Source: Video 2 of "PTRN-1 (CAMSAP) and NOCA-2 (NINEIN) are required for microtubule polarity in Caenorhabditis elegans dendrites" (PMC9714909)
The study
The authors use mutants and live imaging of the PVD neuron in C. elegans to test what two proteins linked to microtubule minus-ends, PTRN-1 (CAMSAP family) and NOCA-2 (NINEIN homologue), do in dendrites. Earlier work reported that RAB-11-positive endosomes in this neuron carry the microtubule nucleator γ-tubulin.

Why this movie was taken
It compares these vesicles in four genotypes, in four stacked, labelled panels from top to bottom: wild type, ptrn-1 mutant, noca-2 mutant and ptrn-1;noca-2 double mutant. Each shows a developing PVD neuron with its growing anterior dendrite in a living, anaesthetised larva (L2-L3 stage animals were picked for imaging). Green is GFP::RAB-11, marking the vesicles; magenta marks the neuron (probably a membrane-targeted mCherry, judging from the strain list). Spinning disk confocal. The printed clock (min:sec) runs from 00:00 to 10:00 over 301 frames, so about 2 s per frame. No scale bar is shown.

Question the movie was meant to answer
Where are the RAB-11 vesicles in the developing neuron, how do they move over time, and does this differ between genotypes?

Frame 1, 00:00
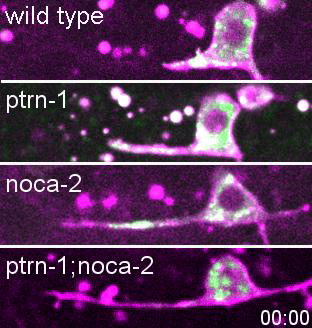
PVD is a sensory neuron whose anterior dendrite is extending from the cell body in each of these larvae. RAB-11 marks recycling endosomes, which motors carry along microtubules. Earlier work found that these endosomes travel with γ-tubulin complexes just behind the growing tip. From there microtubules grow both back along the shaft, building the minus-end-out dendritic array, and forward into the growth cone [PMC7375809]. PTRN-1 (CAMSAP family) and NOCA-2 (NINEIN homologue) are both linked to microtubule minus-ends. The mutants therefore test whether these proteins help place or move the vesicles, either directly or through the tracks they run on.

At the start, the wild-type neuron holds scattered RAB-11 puncta around its nucleus and a dense cluster inside its short dendrite, set back from a tip with less RAB-11. The noca-2 neuron has a comparable elongated cluster, well out along a longer dendrite and also short of the tip. In the ptrn-1 neuron, RAB-11 signal fills the perinuclear cytoplasm and extends to near the dendrite's end, but much of this cell is saturated, so its brightness cannot be compared with the others. The double mutant keeps coarse RAB-11 clumps in its cell body, while its dendrite has only faint signal and no distal cluster, which suggests failed delivery or retention. One frame of one cell per genotype, at differing dendrite lengths, cannot yet separate these or reveal movement.

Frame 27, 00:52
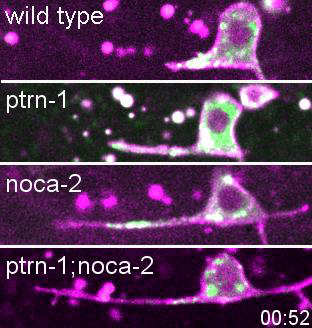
The RAB-11 endosomes in the wild-type and noca-2 dendrites behave as a held population: over 52 s their clusters change shape internally but stay at roughly the same distance from the cell body. Such persistence fits vesicles shuttling over short distances, or opposing motors balancing each other. In wild type, weaker RAB-11 spots lie ahead of the cluster from the start and shift only slightly. Losing NOCA-2 alone does not abolish clustering.

In the ptrn-1 dendrite, RAB-11 is uneven, with a patch near the tip and another bright spot nearer the cell body, so vesicles enter and reach the distal dendrite without PTRN-1.

The double mutant still builds no distal cluster. Small puncta do appear in its proximal dendrite, so entry is not fully blocked. Several clumps in its cell body vanish within 8 s, probably a focus shift, while the few remaining ones barely move.

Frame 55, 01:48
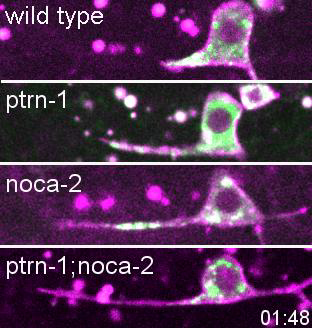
The RAB-11 endosomes in the wild-type dendrite look mobile as a group. Their cluster is compact behind a nearly bare tip at 01:20, sends a spot ahead of it by 01:38, then spreads into a tapering streak almost to the tip by 01:48. The dendrite barely changes length, so redistribution along existing tracks, probably by competing motors, explains this better than growth.

The noca-2 cluster stays cohesive and does not pull back. A small group of vesicles ahead of it fades to a faint spot between about 01:00 and 01:30, while the front of the main mass creeps toward the tip, so some of that group may have been drawn into it. Clustering thus survives NOCA-2 loss in this cell.

The ptrn-1 dendrite still carries RAB-11 in shifting patches along its length. By 01:48 it pushes out a thin, filopodium-like tip with little RAB-11.

In the double mutant, puncta appear in the proximal dendrite but their reach fluctuates, and none build a distal cluster. Clumps seen again around the upper nucleus favour the earlier focus-shift reading, though movement is possible.

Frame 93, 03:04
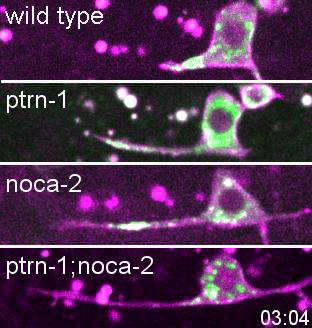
RAB-11 endosomes in the wild-type dendrite have regrouped. The streak that reached almost to the tip at 01:48 has gathered again behind a nearly bare end, with a smaller spot ahead of it. Spreading that reverses within about a minute suggests a zone where vesicles are repeatedly recaptured rather than fixed to one site. Earlier work on γ-tubulin in these dendrites saw similar cycles, with kinesin-1 dispersing the cluster forward and dynein re-gathering it [PMC7375809].

The noca-2 cluster condenses by about 02:00, mainly by losing its proximal part, and creeps slightly tipward. Puncta behind it run outward from the cell-body side, for example at about 02:10 to 02:18, while another parks in the proximal shaft. The cluster is thus probably resupplied from the cell body.

In the ptrn-1 neuron the thin tip extends well beyond the old end, and the distal RAB-11 patch shifts forward behind it. The proximal stretch dims, but the membrane marker dims there too, so that fading need not mean vesicles leaving. Advance with the growing tip therefore remains possible without PTRN-1.

The double mutant keeps RAB-11 as separate perinuclear clumps with a few puncta at the dendrite base. Still no distal cluster forms, so the defect persists through three minutes.

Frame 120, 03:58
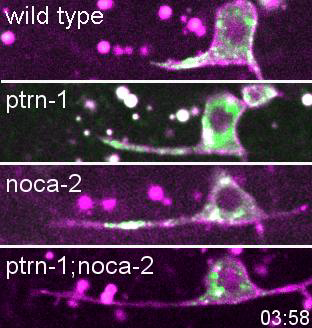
The wild-type dendrite advances in this interval, and its RAB-11 population goes with it. Around 03:40 to 03:48 the blunt end becomes a thin, pointed process that lengthens to 03:58, while the cluster stretches forward to its base. The endosomes thus lie just behind new outgrowth, where any γ-tubulin they carry could seed microtubules. Whether they drive growth or follow it cannot be told from one step.

The ptrn-1 dendrite's thin tip shortens, or partly leaves the focal plane, which changes at about 03:52. Its distal RAB-11 patch continues its slow forward shift and now lies close to the end. A second patch in the proximal shaft moves toward the cell body from about 03:50, so vesicles travel both ways without PTRN-1.

The noca-2 cluster creeps only slightly tipward, but a small punctum becomes distinct at its distal edge, and another enters from behind at about 03:20 to 03:32, suggesting exchange.

The double mutant again sends puncta only into the proximal dendrite. Its perinuclear clumps rearrange modestly, with the upper ones fading by 03:58, possibly through focus, and no distal cluster forms.

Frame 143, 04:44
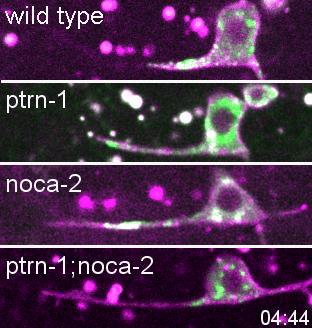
The wild-type dendrite keeps lengthening its new thin process until about 04:25, by nearly as much as in the previous interval. A RAB-11 punctum rides at its advancing tip from about 04:06 and fades by 04:44. Behind it, the main cluster draws together from a stretched streak into a compact mass at the base of the process. Endosomes can therefore accompany the tip, but most of the population is kept behind it, probably by motors returning them.

The ptrn-1 dendrite also re-extends a thin tip. A small RAB-11 spot leaves the distal patch and moves into it at about 04:00 to 04:20, while the patch itself condenses behind. The shaft patch that had been moving toward the cell body reaches the proximal dendrite by about 04:10. This resembles the wild-type arrangement, so distal placement does not strictly require PTRN-1 in this cell.

The noca-2 cluster holds its place, and the punctum at its distal edge merges with it, supporting local exchange.

In the double mutant, a bright RAB-11 streak forms in the proximal dendrite but stays near the cell body. Vesicles thus enter but do not visibly progress, pointing to failed outward transport more than blocked entry.

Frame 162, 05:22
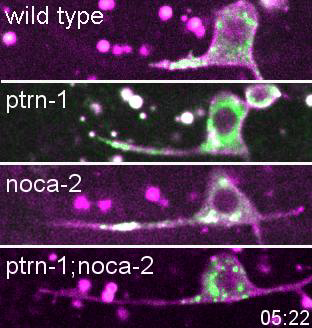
The wild-type RAB-11 endosomes shift toward the tip as the thin process stops advancing. The process shortens slightly and thickens, while the cluster's leading edge moves into its base. A small spot occupies the very tip from about 04:58 to 05:16 and is gone by 05:22, a second brief visit. A short membrane spike also appears on the dendrite above the cluster, possibly an exploratory filopodium.

In the ptrn-1 dendrite, the compact distal patch spreads: RAB-11 now lines the thin tip, and a separate patch sits back along the shaft. This resembles the reversible spreading seen earlier in wild type, so vesicles still move both ways without PTRN-1.

The noca-2 cluster holds, with a punctum distinct again at its leading edge. At its rear, a punctum detaches from the one parked in the proximal shaft at about 05:00 and runs outward into the cluster within roughly 10 s. Delivery from the cell-body side is therefore directed and works without NOCA-2.

The double mutant's proximal streak breaks into puncta that reach only slightly farther, and no distal cluster forms. Its perinuclear clumps multiply on the dendrite side, though focus may contribute.

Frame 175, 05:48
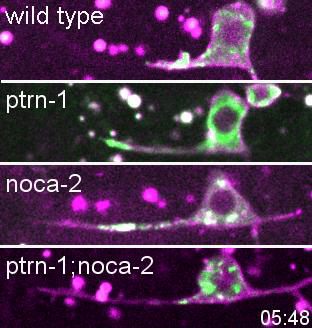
The wild-type RAB-11 endosomes enter a new side protrusion. The short spike seen at 05:22 thickens from about 05:36 into a stubby bulge filled with RAB-11, continuous with the cluster at its base. The main process keeps roughly its length. Vesicles can therefore be diverted into a nascent branch, though whether they support its growth or simply fill the widened space is unclear; it may yet retract.

In the ptrn-1 dendrite, the spread vesicles appear to regroup: the separate shaft patch disappears by about 05:40 while RAB-11 forms a compact distal mass, and the thin tip shortens. The shaft's membrane signal dims over the same period as the focus drifts, so how much of this is real gathering is uncertain.

The noca-2 cluster holds, but its leading punctum becomes a short streak and more puncta line the shaft toward the cell body, consistent with continued exchange.

In the double mutant, perinuclear clumps coalesce into a larger mass on the dendrite side. Proximal puncta rearrange without reaching farther, so entry still does not lead to distal accumulation.

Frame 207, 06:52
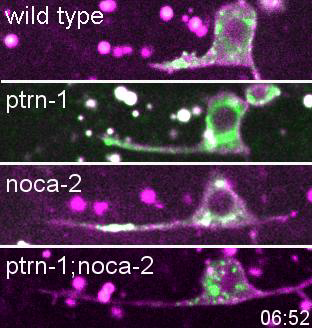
The wild-type side protrusion fails to become a branch in this interval. It stays a RAB-11-filled bulge until about 06:20, then shrinks into low, irregular spikes spread toward the cell body, while most of the RAB-11 signal remains as a cluster in the main shaft. RAB-11 entry is therefore not enough to stabilise an outgrowth here. Perhaps no lasting microtubules formed in it, but these are not labelled. The main process keeps its length, and a small bump begins on the opposite side.

In the ptrn-1 dendrite, the distal patch persists near the tip and shrinks only gradually. Puncta along the shaft become visible in a single step at about 06:10 as the image is refocused, so they were probably already there and do not show a sudden dispersal.

The noca-2 cluster keeps its position, with its proximal puncta changing.

In the double mutant, the large perinuclear mass compacts into one rounded clump with smaller puncta around it. The dendritic puncta reach farther than usual from about 06:10, but still only the proximal part. One runs back toward the cell body at 06:44 to 06:52, covering about a quarter of a cell-body width. Vesicles that enter can thus be returned, so impaired retention, as well as weak outward transport, could prevent accumulation.

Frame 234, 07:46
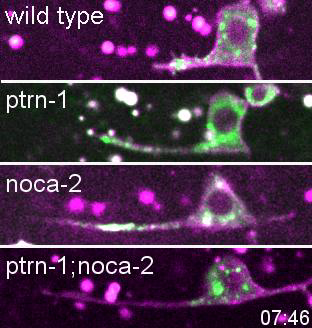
The wild-type RAB-11 endosomes draw together again while the membrane around them keeps probing. The signal that lined the proximal shaft thins, leaving a compact cluster at the base of the thin process, whose length hardly changes. The low spikes on the cell-body side disappear. On the opposite side, a spike at the cluster grows from the earlier bump, persists through the interval and holds RAB-11 from about 07:30, while a new one starts across from it by 07:46. Outgrowths away from the cluster thus turn over, whereas those at it may be favoured.

In the noca-2 neuron, an elongated RAB-11 carrier leaves the dendrite base at about 07:10 and reaches the cluster by about 07:24, close to a cell-body width in 14 s. Such a steady one-way run indicates motor-driven delivery without NOCA-2. At about 07:42, puncta also begin to leave the front of the cluster toward the tip.

In the ptrn-1 neuron, RAB-11 pushes from the perinuclear pool into the dendrite base from about 07:28, while a small patch holds near the tip and the shaft between carries only sparse puncta. This looks like fresh entry from the cell body, not yet delivery.

The double mutant's proximal puncta reach no farther, perhaps slightly less far, and its cell body retains one large clump with fewer small ones.

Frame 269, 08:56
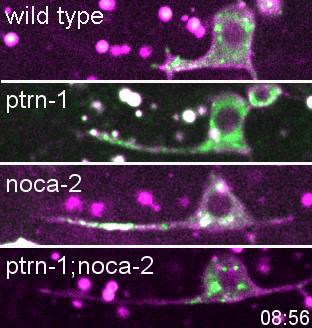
The wild-type dendrite now holds opposing side spikes beside the cluster, and RAB-11 endosomes enter them. The one present at 07:46 persists with RAB-11 inside it at about 08:00, and the one across from it lengthens to a long filament by about 08:20, while the main process shortens slightly. The cluster first stretches toward the cell body, then thins by 08:56 as small spots sit along the upper spike and at the main tip. Vesicles are therefore being distributed among competing outgrowths, though the earlier RAB-11-filled bulge collapsed, so their presence does not predict survival.

The noca-2 cluster feeds vesicles forward. A first punctum runs to near the tip by about 08:05, pauses and is lost from view, and from about 08:15 a string of puncta settles in the previously dim stretch ahead of the cluster and remains. Forward release, probably motor-driven, thus persists without NOCA-2.

In the ptrn-1 dendrite, the distal patch lies slightly nearer the tip and trails a beaded streak, some of whose apparent beads are gut granules beside the dendrite. The RAB-11 tongue at the base advances and withdraws without visibly bridging the mid-shaft, so entry has not become clear delivery.

The double mutant's proximal puncta fluctuate without reaching farther, and its main perinuclear clump persists.

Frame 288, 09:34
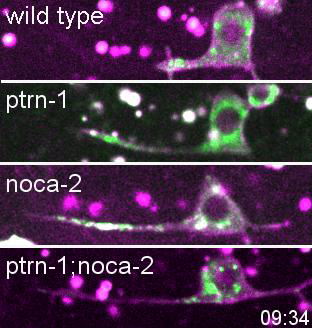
The wild-type RAB-11 endosomes withdraw from the competing outgrowths into the main shaft. The spot on the upper spike fades, and the one at the main tip moves steadily back toward the cluster as the process shortens, nearly rejoining it by 09:34. The vesicles again form a compact cluster at the base of the spikes. The spikes remain, so their membrane can outlast a vesicle visit, just as the earlier bulge collapsed despite being filled.

The ptrn-1 dendrite extends: by 09:34 a thin process reaches beyond the gut granule that lay ahead of it at the start. The bright dot on this process is that granule, not vesicles. RAB-11 forms a distinct patch behind it, having moved forward with the tip over the movie. Growth and the advance of a distal vesicle population can thus proceed together without PTRN-1. The RAB-11 tongue at the dendrite base still does not bridge the mid-shaft.

The noca-2 cluster keeps its place relative to the cell body, allowing for the animal's drift. The forward puncta persist, now almost continuous with its distal edge, so they look like a lasting extension rather than a brief release.

In the double mutant, RAB-11 spreads along the dendrite-facing side of the nucleus, while the clumps elsewhere barely move. Puncta again occupy only the dendrite base, so supply near the entrance still does not produce distal delivery.

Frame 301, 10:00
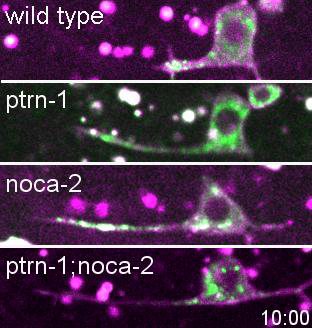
The ptrn-1 dendrite keeps its thin extension and its distal RAB-11 patch behind the tip. Faint RAB-11 signal seems to fill the shaft from 09:56, but the membrane marker brightens there at the same moment as the focus changes, so this is not evidence of vesicles crossing from the cell body.

Wild-type vesicles remain clustered at the base of the persistent spikes, now with finer puncta trailing toward the cell body. The noca-2 cluster and its forward puncta also hold, so neither single loss abolishes distal placement in these cells.

In the double mutant, RAB-11 beside the nucleus contracts into a rounder clump, and puncta still stop in the proximal dendrite. Because this dendrite is about as long as the noca-2 one, shortness does not explain the missing cluster. PTRN-1 and NOCA-2 probably act redundantly. The study's EBP-2 movie, of other cells, shows microtubules in the shaft growing mainly toward the cell body in wild type and both single mutants but outward in the double mutant. Reversed tracks could impair vesicle placement, but they could equally follow from losing a distal nucleation site, as reported when γ-tubulin is depleted or kinesin-1 is mutant [PMC7375809]. This movie cannot tell which comes first.

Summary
PVD extends its anterior dendrite while motors carry RAB-11 endosomes along microtubules. In earlier work these vesicles travel with γ-tubulin, and microtubules grow from them just behind the tip [PMC7375809].

In wild type, they repeatedly gather behind the tip, spread and regroup (compact 01:20, streak 01:48, regrouped by 03:04). The cluster follows a new outgrowth (03:40-04:25, with a punctum riding the tip), enters a side bulge at 05:36-06:20 that then collapses, and ends at the base of longer spikes. Over ten minutes it advances by about a fifth of a cell-body width.

The noca-2 neuron keeps a cohesive cluster that creeps slightly outward. Single carriers run into it from the cell-body side (05:00, 07:10-07:24), and from 07:42 puncta leave its front toward the tip, where some stay.

The ptrn-1 neuron has strong perinuclear signal and a distal patch that advances steadily behind a growing tip, by a third to a half of a cell-body width. Patches in its shaft also move both ways (03:50-04:20).

The double mutant keeps RAB-11 in perinuclear clumps and proximal puncta throughout, without a distal cluster. A punctum seen to travel there returned toward the cell body (06:44-06:52). Its vesicles are probably impaired in outward transport or retention.

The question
The movie answers partly. Location is clear: wild-type and noca-2 vesicles cluster behind the tip, ptrn-1 vesicles form a distal patch plus a bright perinuclear pool, and double-mutant vesicles remain in the cell body and proximal dendrite (00:00, 03:04, 05:22, 10:00).

Movement is also visible. Distal populations advance slowly in wild type and both single mutants, and some single runs can be followed: outward in noca-2, at close to a cell-body width in 14 s for the clearest, and both ways in wild type and ptrn-1. Absolute speeds need a scale. Several apparent dispersals in ptrn-1 and changes in the double mutant coincide with focus steps (ptrn-1 at 03:52, 06:10 and 09:56) and should not be read as transport.

The double-mutant difference is strong and lasts ten minutes, suggesting redundancy between PTRN-1 and NOCA-2. With one cell per genotype, subtler differences between the single mutants and wild type remain unproven.

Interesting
1. Vesicles and outgrowths can part company. The wild-type bulge collapsed although filled with RAB-11 (05:48-06:52), a spike opposite it that also received RAB-11 lasted from about 07:00 to the end, and spikes remained after vesicles left (09:34). Vesicle entry may not decide branch survival; microtubules or actin might. Moderately sure, from few events. Test: image RAB-11 with microtubule and actin markers across many protrusions.

2. The double-mutant dendrite is long without a distal RAB-11 cluster (00:00-10:00). In the study's EBP-2 movie, double-mutant comets run outward, while those of the other three genotypes run mainly toward the cell body. Outgrowth may therefore proceed on reversed tracks without a distal nucleation site. The absence and the reversal are clear, but were seen in different cells, and which causes which is unknown. Test: image RAB-11 and EBP-2 together from the start of outgrowth.

3. The ptrn-1 neuron has an unusually filled perinuclear pool, and the adjacent cell also shows ring-like RAB-11 signal (05:22-10:00). This could mean altered trafficking, but much of this cell is saturated, so higher expression or brighter display may explain it. Low confidence. Test: endogenously tagged RAB-11 at matched exposure, with PVD-specific PTRN-1 rescue.

